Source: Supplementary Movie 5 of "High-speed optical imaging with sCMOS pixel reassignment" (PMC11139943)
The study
The authors built sHAPR, in which a fibre bundle rearranges a small microscope image (20 × 40 fibres) into a thin strip that an sCMOS camera can read very fast. Software then rebuilds the coarse 2D image. They test it on flowing cells, heart muscle cells and neurons.

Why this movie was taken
It tests sHAPR on spontaneous calcium activity in a cardiomyocyte derived from human induced pluripotent stem cells, loaded with the calcium dye Oregon Green (brighter when calcium rises), 100× objective, 488 nm laser, 37 °C. There are three sequences: grey widefield fluorescence at 30 Hz (labelled 0.5x speed); sHAPR at 9.35 kHz of later activity in the same cell; and a slowed comparison (0.006x), with sHAPR (coarse red pixels) above and widefield (grey) below. A red box marks the same region in both panels. The exact meaning of the red intensity is not stated. Clocks are in ms and differ between sequences. Scale bar probably 10 µm (as in the related figure).

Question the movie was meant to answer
Where and when does calcium signal change in the cell, and what does each imaging speed show of it?

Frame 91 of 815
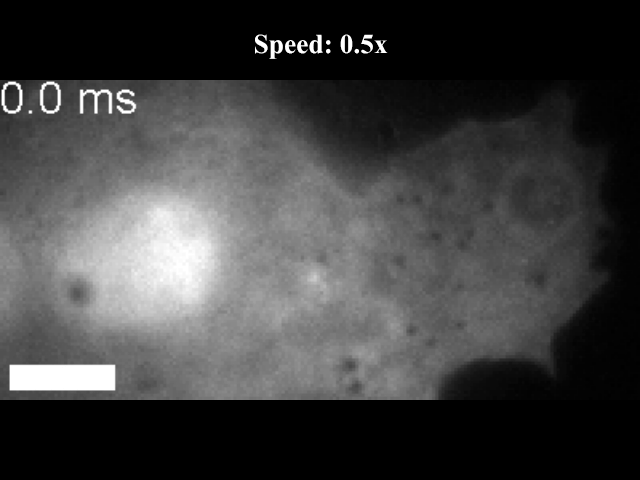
A human stem-cell-derived cardiomyocyte couples electrical excitation to contraction through calcium. In cardiomyocytes generally, an action potential opens L-type channels, and the entering calcium triggers ryanodine receptors to release more from the sarcoplasmic reticulum. Calcium then binds troponin C, and SERCA and the sodium-calcium exchanger clear it. Stem-cell-derived cells are usually immature, with few or no T-tubules, so release can start near the membrane or at scattered stores and spread inward; they can also fire without a stimulus. Oregon Green reports these rises, and the experiment asks where they begin and how fast they spread, first at 30 Hz, or about 33 ms per image.

At time zero the cell is spread flat, its thin margin drawn into points that are probably adhesion sites. Small dark spots are probably vesicles or lipid droplets that exclude dye. The brightest rounded area, roughly 15 µm across if the bar is 10 µm, is probably the nucleus or thick perinuclear cytoplasm, though an overlying cell is possible; the dimmer ring near the pointed margin could be another nucleus or a vacuole. Because this single-wavelength dye also brightens with thickness and loading, one frame cannot show whether calcium is high there or the cell is at rest. Only change over time can.

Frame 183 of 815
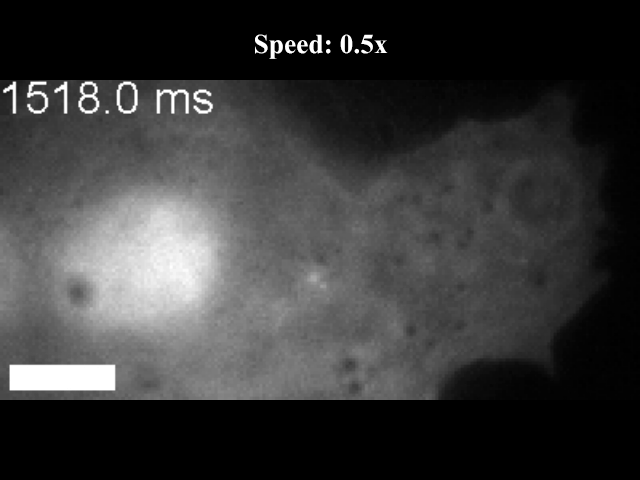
The cell finishes one calcium wave, then releases calcium twice more from its upper lobe. At time zero the pointed lobe is already high and clearing, and falls halfway by about 300 ms, while cytoplasm in the cell body still rises to a peak near 200 ms. Calcium was therefore probably passing from lobe to body in a wave that began before recording. The body stays high until about 1000 ms, then falls halfway by roughly 1200 to 1300 ms.

The rounded area rises with the cytoplasm around it, but clears later, reaching half only after about 1450 ms. This favours a nucleus: in rat ventricular myocytes, nuclear calcium follows the cytosol through pores and decays more slowly (PMC6373492). Display saturation hides its exact peak.

Meanwhile, fresh release starts in the upper lobe near the concave cell edge at about 495 ms, spreads through roughly 200 µm² of the lobe by 630 ms and fades. The same place fires again at 1353 ms and spreads similarly by 1518 ms. Ryanodine-receptor clusters there probably recruit their neighbours, then stop before engaging the lower lobe. The cell margin moves less than 0.1 µm, so no contraction is detectable.

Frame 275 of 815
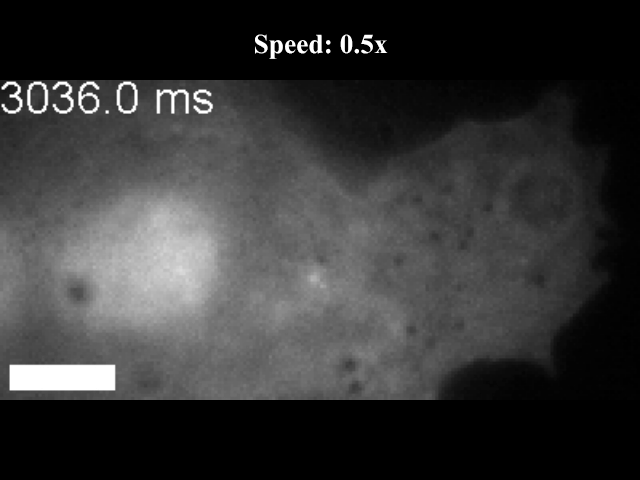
The cell fires a series of local calcium releases, and the last pair merges into a wave. The upper-lobe release fades by about 1650 ms. A patch about 4 µm across then appears beside the concave edge at 1683 ms, and the upper lobe fires again from 1947 ms, reaching roughly 110 µm² before failing. A weak release starts beside the concave edge at 2244 ms and spreads into the body by 2310 ms. In stem-cell-derived cardiomyocytes, sparks average about 2.3 µm and 31 ms and recur at some sites (PMC3567046); most of these events are larger, so several ryanodine-receptor clusters probably fire together.

At 2706 ms the upper lobe fires once more, and by 2739 ms a second site opens between the concave edge and the probable nucleus. They join by 2772 ms, and the wave sweeps through the lobe at about 100 µm/s and into mid-cell, covering nearly 700 µm² by 2904 ms. Its staggered fronts fit store release better than an action potential. Two sites firing close together probably supplied enough calcium to engage neighbours that single releases left quiet.

By 3036 ms the lobe is clearing, probably through SERCA and sodium-calcium exchange. The probable nucleus keeps losing calcium and joins only faintly.

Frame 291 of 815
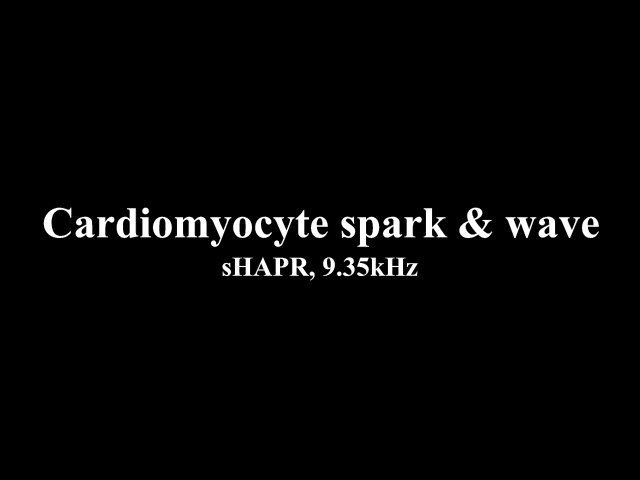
The cell clears its wave from the lobe and mid-cell, then starts another release before this widefield sequence ends. Lobe signal falls steadily from 3036 to 3267 ms, returning close to its earlier low level, while the rounded probable nucleus holds nearly steady. From about 3201 ms a new patch forms in the upper cytoplasm between the probable nucleus and the concave edge, growing from roughly 10 to 90 µm² by 3267 ms. It is near the second site of the preceding wave, so those stores have probably refilled and their ryanodine receptors recovered in about half a second. Its outcome is not recorded. The small bright spot in mid-cell persists throughout and is probably a dye-rich organelle.

The title announces a "spark & wave" at 9.35 kHz. A spark is a brief opening of one ryanodine-receptor cluster; in stem-cell-derived cardiomyocytes it averages about 31 ms (PMC3567046), close to one widefield interval. A wave forms when that calcium triggers neighbouring clusters. At 33 ms per image, the cell's wave could be followed, but a spark's rise would fall between frames; at about 0.1 ms, its onset and spread could be ordered.

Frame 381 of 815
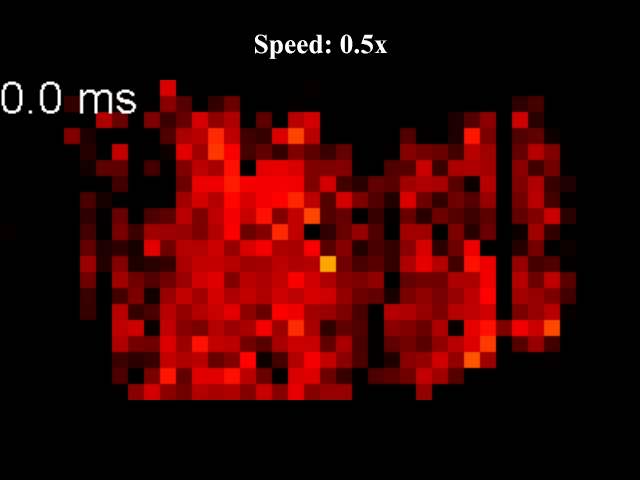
The same cardiomyocyte is now sampled in later activity about every 0.1 ms, but this opening frame, at 0.0 ms on a new clock, cannot show whether it is resting, releasing calcium or clearing it. Signal fills a broad region and a smaller one beside it, with a dim strip between. Their outline, including the concave edge and the pointed margin, matches the widefield cell, so these are the cell body with its probable nucleus and the lobe; the strip may be thinner cytoplasm or poorly transmitting fibres. The probable nucleus does not stand out as it did in widefield, so the display may not show raw dye brightness.

The single brightest spot is not yet a spark: it is one fibre wide and lies within about a fibre of the persistent bright organelle seen in widefield, although uneven fibre transmission or photon noise could also produce it. A real spark should rise, spread to neighbouring fibres as calcium diffuses, and fade. A wave at a typical 100 µm/s would advance only about 0.01 µm per image, so its front should move gradually over many images, whereas an action potential would raise calcium almost cell-wide within milliseconds to tens of milliseconds.

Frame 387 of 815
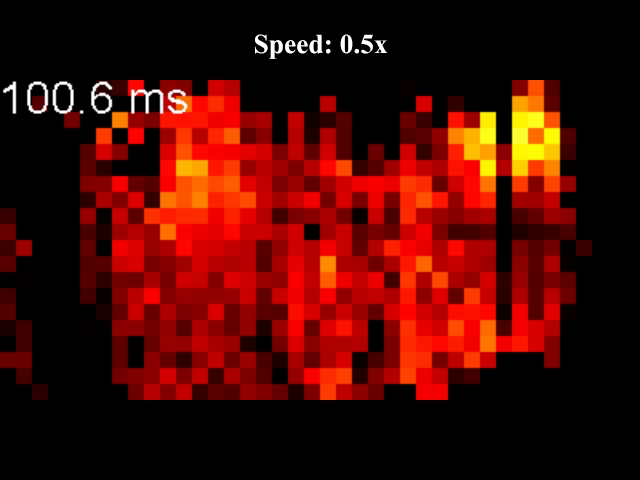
The cell is now releasing calcium locally, at two separated sites rather than everywhere at once, which argues against an action-potential-triggered transient. One patch gathers from about 35 ms, is distinct by 65.4 ms, and persists with only modest further spread. The other appears near the opposite end of the sampled region as a few bright fibres at 65.4 ms. By 100.6 ms it is much stronger and has expanded inward, on both sides of a dark column that is probably poorly transmitting fibres.

This second site is still growing roughly 35 ms after it was first visible, longer than a single spark typically rises. Neighbouring ryanodine-receptor clusters are therefore probably being recruited by diffusing calcium, perhaps starting a wave, though a sustained front is not yet shown. The first patch may be prolonged release from several clusters.

The earlier bright spot stays in place and flickers, so it is probably not a spark. The dim mid-region brightens and darkens repeatedly, weakening its reading as thinner cytoplasm.

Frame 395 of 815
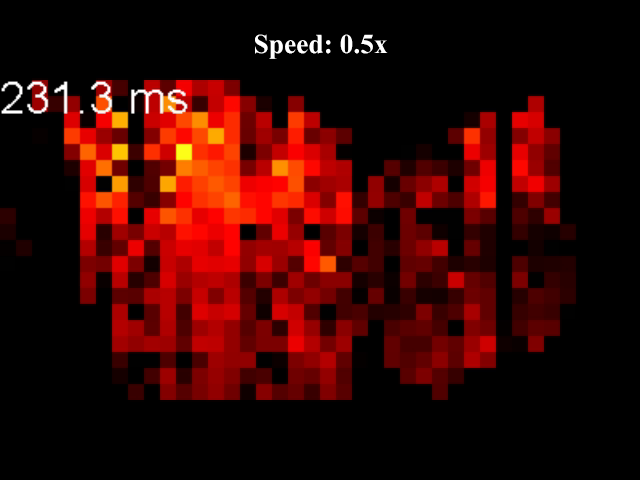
The cell now shows two different fates for its release sites. The second site is strongest at about 100 to 131 ms, then fades through 231 ms without sending a front inward. Release there probably stopped, while diffusion, SERCA and dye binding lowered free calcium. Its roughly 150 ms life suggests a prolonged spark or a few clusters firing together, so my suggestion that it might start a wave now looks wrong.

The first patch instead stays active and widens, toward its nearby cell edge from about 131 ms and into mid-cell cytoplasm, most clearly by 201 ms. This is better evidence for a slow wave, in which calcium recruits neighbouring ryanodine-receptor clusters, although diffusion from one long-lasting source could look similar at this coarse sampling.

Between 201 and 231 ms, the whole half around the second site dims together. That is abrupt for calcium pumping, and this region has fluctuated before, so part of it may be signal instability or display scaling.

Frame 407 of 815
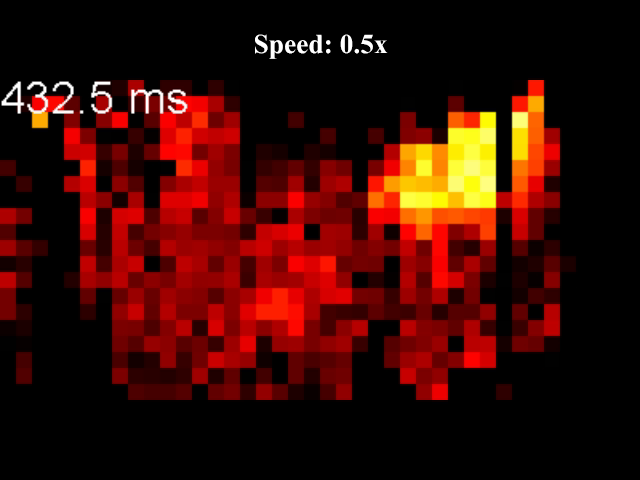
The cell starts a much stronger local release around where the second site fired earlier. The upper lobe is quiet at 367 ms; by 397 ms a compact bright patch has appeared near the cell edge, and by 432 ms it has grown two or three fibres deeper into the cytoplasm and appears beyond the dark column. The rapid onset followed by outward growth fits ryanodine-receptor clusters recruiting their neighbours, so this is the best wave candidate in this recording so far, although diffusion from a large release could also widen it. It lies in the same part of the upper lobe where widefield release began repeatedly. The same stores are probably firing again, roughly 300 ms after the earlier event, once SERCA had refilled them and the receptors had recovered.

The first patch instead faded gradually from 231 to 367 ms without sending a front across the cell, so my slow-wave reading now looks weak; prolonged local release fits better. The second half's dimming at 231 ms had reversed by 266 ms, which supports signal instability.

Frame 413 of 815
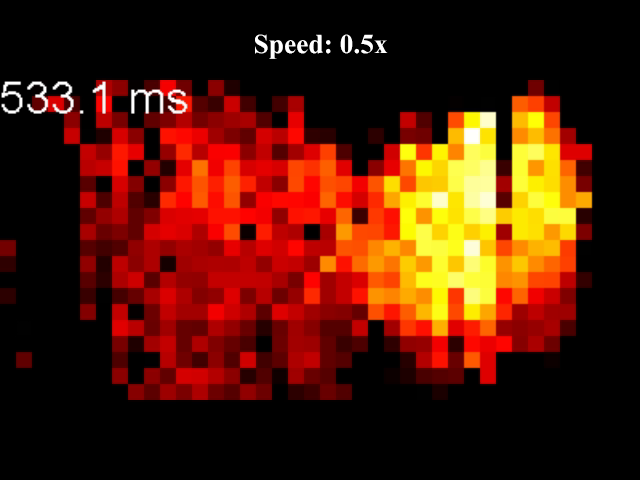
The cell now has a propagating calcium wave, making the wave reading much stronger than at 432 ms. From its origin near the cell edge, the bright zone moves deeper into this lobe at a nearly even 2 to 3 fibres per 30 to 35 ms, about 110 µm/s, through 533 ms, staying strong as it goes. Diffusion from a single source should weaken and slow with distance, so the steady pace suggests that ryanodine-receptor clusters are firing in turn and renewing the signal. The speed matches the wave this cell made in widefield, as expected if both spread by the same store-driven relay.

Spread toward the other half is weaker. The connecting cytoplasm brightens by 498 ms, and a modest rise reaches mid-cell by 533 ms, probably by diffusion or partial recruitment, though signal instability could contribute. The far half stays much lower, which argues against an action-potential transient. The origin remains bright over 100 ms after onset, so clearance has not yet overtaken release there.

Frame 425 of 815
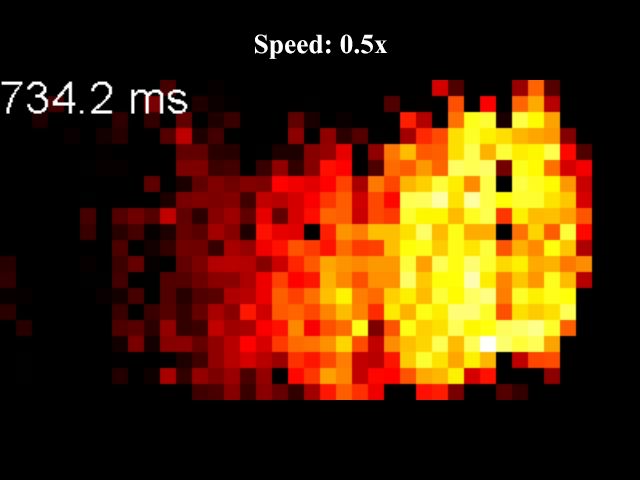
The cell's calcium wave fills almost the whole lobe, then crosses the connecting cytoplasm into mid-cell, where it weakens. The lobe's far margin, still dim at 533 ms, brightens by about 664 ms, completing the spread at much the same pace as before. From 598 ms, calcium rises beyond the narrow connection and spreads a few fibres inward by 664 ms. It then advances little in depth but reaches along the nearby margin by 734 ms.

The mid-cell rise is lower and graded, unlike the strong zone in the lobe. Probably, calcium escaping through the connection recruits some ryanodine-receptor clusters, but too few, or with too little stored calcium, to sustain a strong wave. Diffusion alone remains possible. The far half may also still be recovering from its own earlier release.

The lobe stays bright some 340 ms after onset, so release or slow clearance, prolonged by dye buffering, holds calcium high. The far half dims unevenly, with partial rebounds; SERCA may be clearing it, but bleaching, signal instability or display scaling could also contribute. It has not joined the wave.

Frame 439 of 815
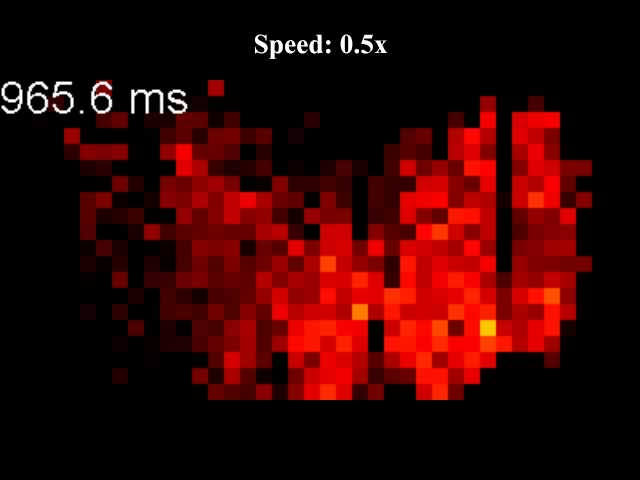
The cell has moved from release to calcium clearance in the lobe, ending the plateau of its wave. The lobe stays strong until about 800 ms, some 400 ms after onset, then dims clearly by 865 ms and further by 965 ms. The far half brightens slightly by 865 ms while the lobe falls, so a global loss of light cannot explain the decline.

Recovery follows roughly the order in which the wave spread. Places near its upper edge lose half their signal by about 865 ms, the centre of the lobe by about 930 ms, while the lower lobe is only reaching that point at 965 ms. Probably, ryanodine-receptor release stops first where it started, as stores empty or channels close, letting SERCA and the sodium-calcium exchanger lower calcium there first. Their separate contributions cannot be seen.

Mid-cell calcium falls less, leaving its lower margin close to the lobe's level. Diffusion through the connection probably helps even out this gradient. The far half's faint, patchy rise may be arriving calcium or signal instability; no strong front enters it, so the wave apparently dies out before engaging that region.

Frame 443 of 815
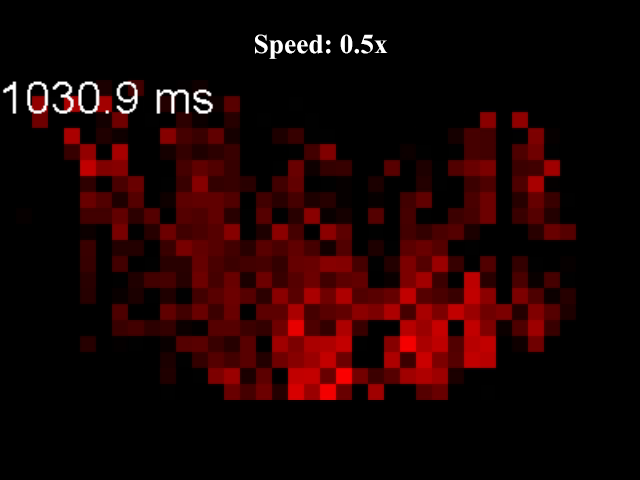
The cell keeps clearing calcium from the lobe, in uneven steps. Its signal falls only moderately by 996 ms, then drops again by 1031 ms, leaving much of the lobe near its dim level before the wave. This step is no larger than the one around 900 to 930 ms, so it does not show clearance speeding up. Mid-cell dims with it, so signal instability or a display threshold may exaggerate the fall; SERCA and the exchanger should remove calcium more smoothly.

The regional order of recovery continues: the upper lobe and the strip beside the outer edge darken most, while the lower lobe and the adjoining mid-cell margin stay highest. The wave reached those places last, so they probably began clearing last; fuller stores, weaker clearance or thicker cytoplasm could add to the difference. The far half remains dim and patchy, with slight brightening at its outer edge but no front, so the wave still has not engaged it.

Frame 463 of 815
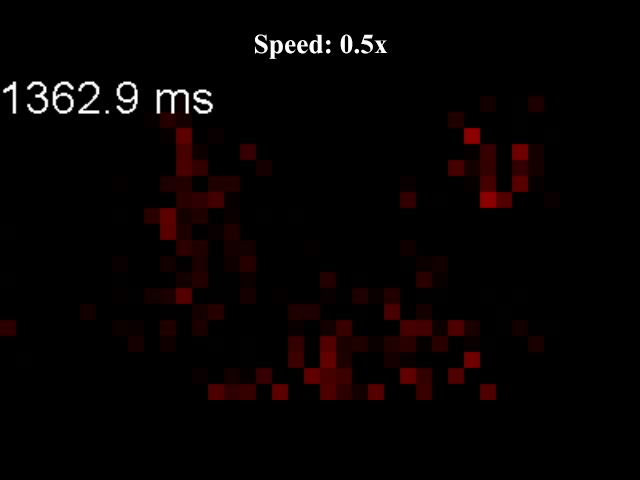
The cell finishes clearing its wave, but not smoothly. The connection and central lobe brighten again slightly by 1066 ms while the lower lobe holds its level, and a compact upper-lobe patch appears at 1131 ms, near the wave's origin. Some ryanodine-receptor clusters probably reopened briefly, though signal instability is possible. The fall I saw at 1031 ms was therefore not the end of release.

The main drop comes between 1131 and about 1167 ms; by 1262 ms the lobe is nearly dark. SERCA and the exchanger probably return calcium toward rest once release stops, but a display threshold may make the loss look too abrupt and too complete.

Meanwhile, a patch in the upper far half stands out at 1197 ms, is strongest at about 1230 to 1260 ms and fades by 1363 ms. Its rise against the falling lobe fits separate local release rather than the wave's late arrival, as no front reaches it. It lies close to the site that released calcium there at 65 ms. Faint signal now returns around the dark column near the wave's origin, too weak and brief to call a new release.

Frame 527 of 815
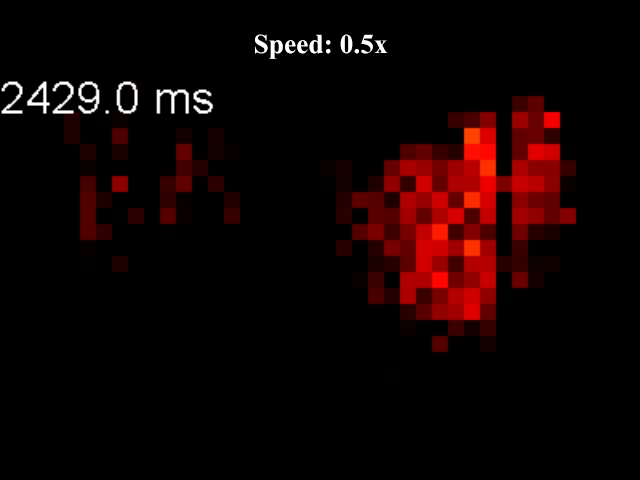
The cell makes a small local wave beside the concave edge, rests, and then begins a second large wave in the lobe. Only a few fibres near the concave edge are lit at 1464 to 1499 ms; by 1529 ms a band stretches from there toward the probable nucleus. It spreads down into mid-cell, its lower limit advancing roughly 10 µm by about 1695 to 1730 ms, with a separate patch in the connection at 1629 ms, and fades by about 2030 ms. This orderly spread fits ryanodine-receptor clusters recruiting their neighbours until too few respond. The lobe stays mostly dark, so the event is local.

Almost the whole cell is then dark until 2263 ms. At 2293 ms the upper lobe fires on both sides of the dark column, close to the first wave's origin and about 1.9 seconds after it. Signal grows inward through 2328, 2364 and 2394 ms, and most of the lobe is bright by 2429 ms. SERCA has probably refilled the stores and the receptors have recovered, making this a recurrent release site. The far half shows only scattered weak signal, again arguing against an action-potential transient.

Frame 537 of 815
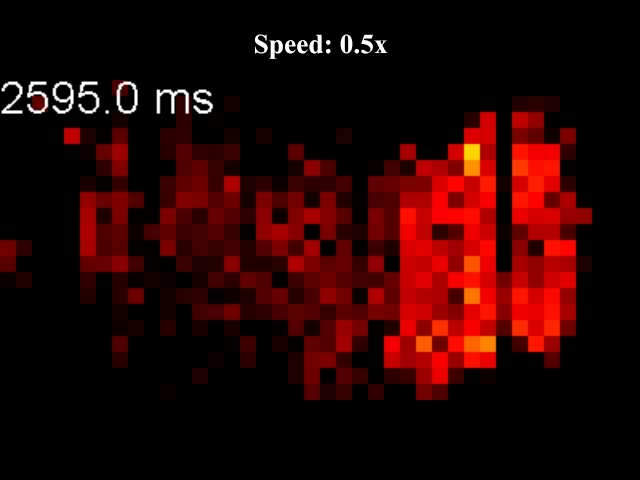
The cell completes its second wave in the lobe, with release spreading toward parts not yet engaged. At 2429 ms the lower lobe margin and lower outer strip beyond the dark column are still dim; both are bright by 2530 ms. From its upper-lobe origin the wave crosses the lobe at about 110 µm/s, the same pace as the first wave, which suggests that the spacing and sensitivity of ryanodine-receptor clusters here have not changed much. Calcium keeps rising beside the dark column through 2560 ms, then holds near a plateau, with the outer strip still gaining at 2595 ms.

Mid-cell is almost dark at 2459 ms but broadly brighter by 2530 ms, and weak signal reaches much of the far half by 2595 ms, farther than in the first wave. Some fibres at the far half's upper edge rise as early as the mid-cell cytoplasm nearer the lobe, or earlier. There is no clear front, and the signal stays well below the lobe. Diffusion from the lobe is probably too slow to explain such quick, distant brightening, so scattered local release is plausible, though signal instability could contribute.

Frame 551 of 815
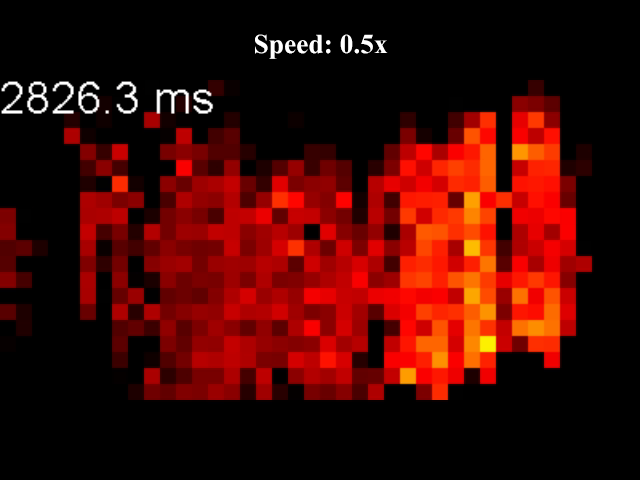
The cell's second wave is now accompanied by a rise through the far half, which the first wave never engaged. Mid-cell is clearly raised by 2630 ms, while the lower far half is still almost dark; the lower far margin begins to fill by 2726 ms, and by 2826 ms nearly all of the far half is raised, still dimmer than the lobe. The order is not simply outward from the lobe, because the far half's upper part was already rising with mid-cell. Scattered release along the upper body, joined by calcium from the lobe and then partly recruiting lower clusters, fits this best. The roughly 200 ms spread without a sharp front argues against an action potential, which would raise both halves nearly together.

The far half was active before the first wave but dark before this one, so its stores and ryanodine receptors had probably recovered more fully. The lobe also brightens beyond its 2595 ms level, so that was not yet a plateau: release there still outpaces clearance. Part of the last step, when both halves brighten together, could be signal instability, but the far half's steady gain since 2660 ms is not flicker.

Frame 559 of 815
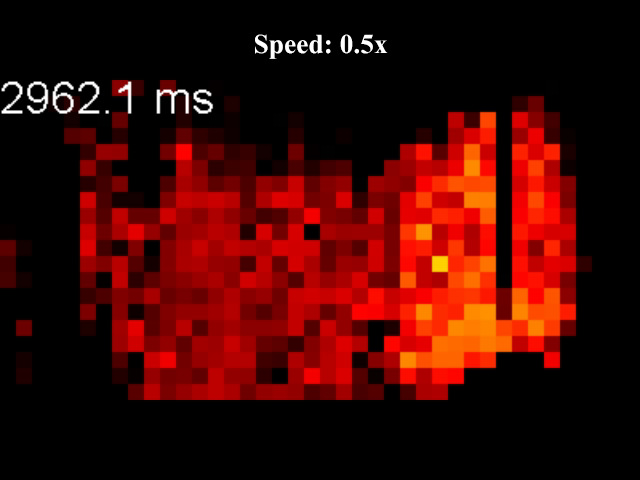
The cell's second wave reaches a plateau, with release and clearance roughly balanced in both halves. The far half holds its raised level from 2826 to 2962 ms without a front or further steady gain, so its filling was not a passing signal fluctuation. It still stays well below the lobe, which fits partial recruitment of ryanodine-receptor clusters, or calcium supplied from the lobe, better than a fully regenerative wave.

The lobe is strongest around 2861 ms and eases only slightly afterwards. It is still bright about 670 ms after this wave began, when the first wave was already nearly gone, perhaps because its stores were better loaded. Its lower part stays highest at 2962 ms, as during the first recovery, suggesting a lasting regional difference in stores, clearance or thickness. The lobe's signal is still only about half that of the first wave, but bleaching during the recording could explain this, so peak calcium in the two waves cannot be compared.

Lower mid-cell beside the connection brightens across several neighbouring fibres at 2861 ms, then weakens by 2962 ms. This is probably brief local release fed by calcium from the lobe, but it does not propagate further.

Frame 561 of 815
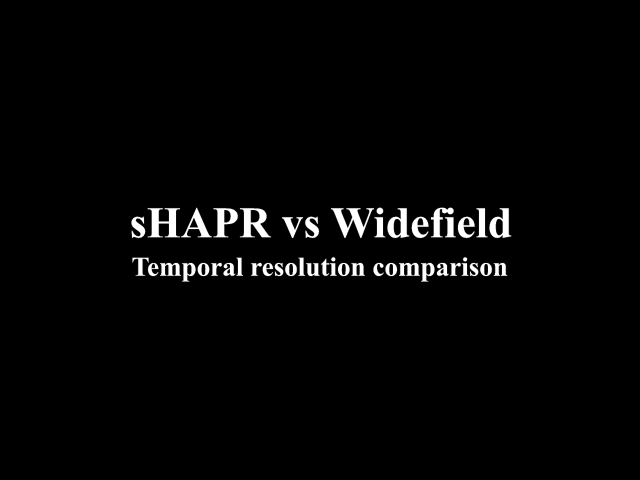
No cell is visible during this title, so the second wave's outcome remains unknown. The cell was last seen at 2962 ms with calcium still raised in both halves and highest in the lower lobe. Unlike the first wave, this one has no recorded recovery, so its full duration and how evenly SERCA and the exchanger clear it cannot be judged.

The title turns to temporal resolution. The waves so far built up over roughly 100 to 500 ms, slow enough for 30 Hz imaging to follow in outline. The images I compared were also usually 30 ms or more apart, so they did not use sHAPR's full speed to order release onsets. Slowed to 0.006x, the comparison should expose changes within single 33 ms widefield intervals, where ryanodine-receptor clusters typically begin to open. At that scale, real release should rise across neighbouring fibres and persist; isolated flicker would more likely be noise.

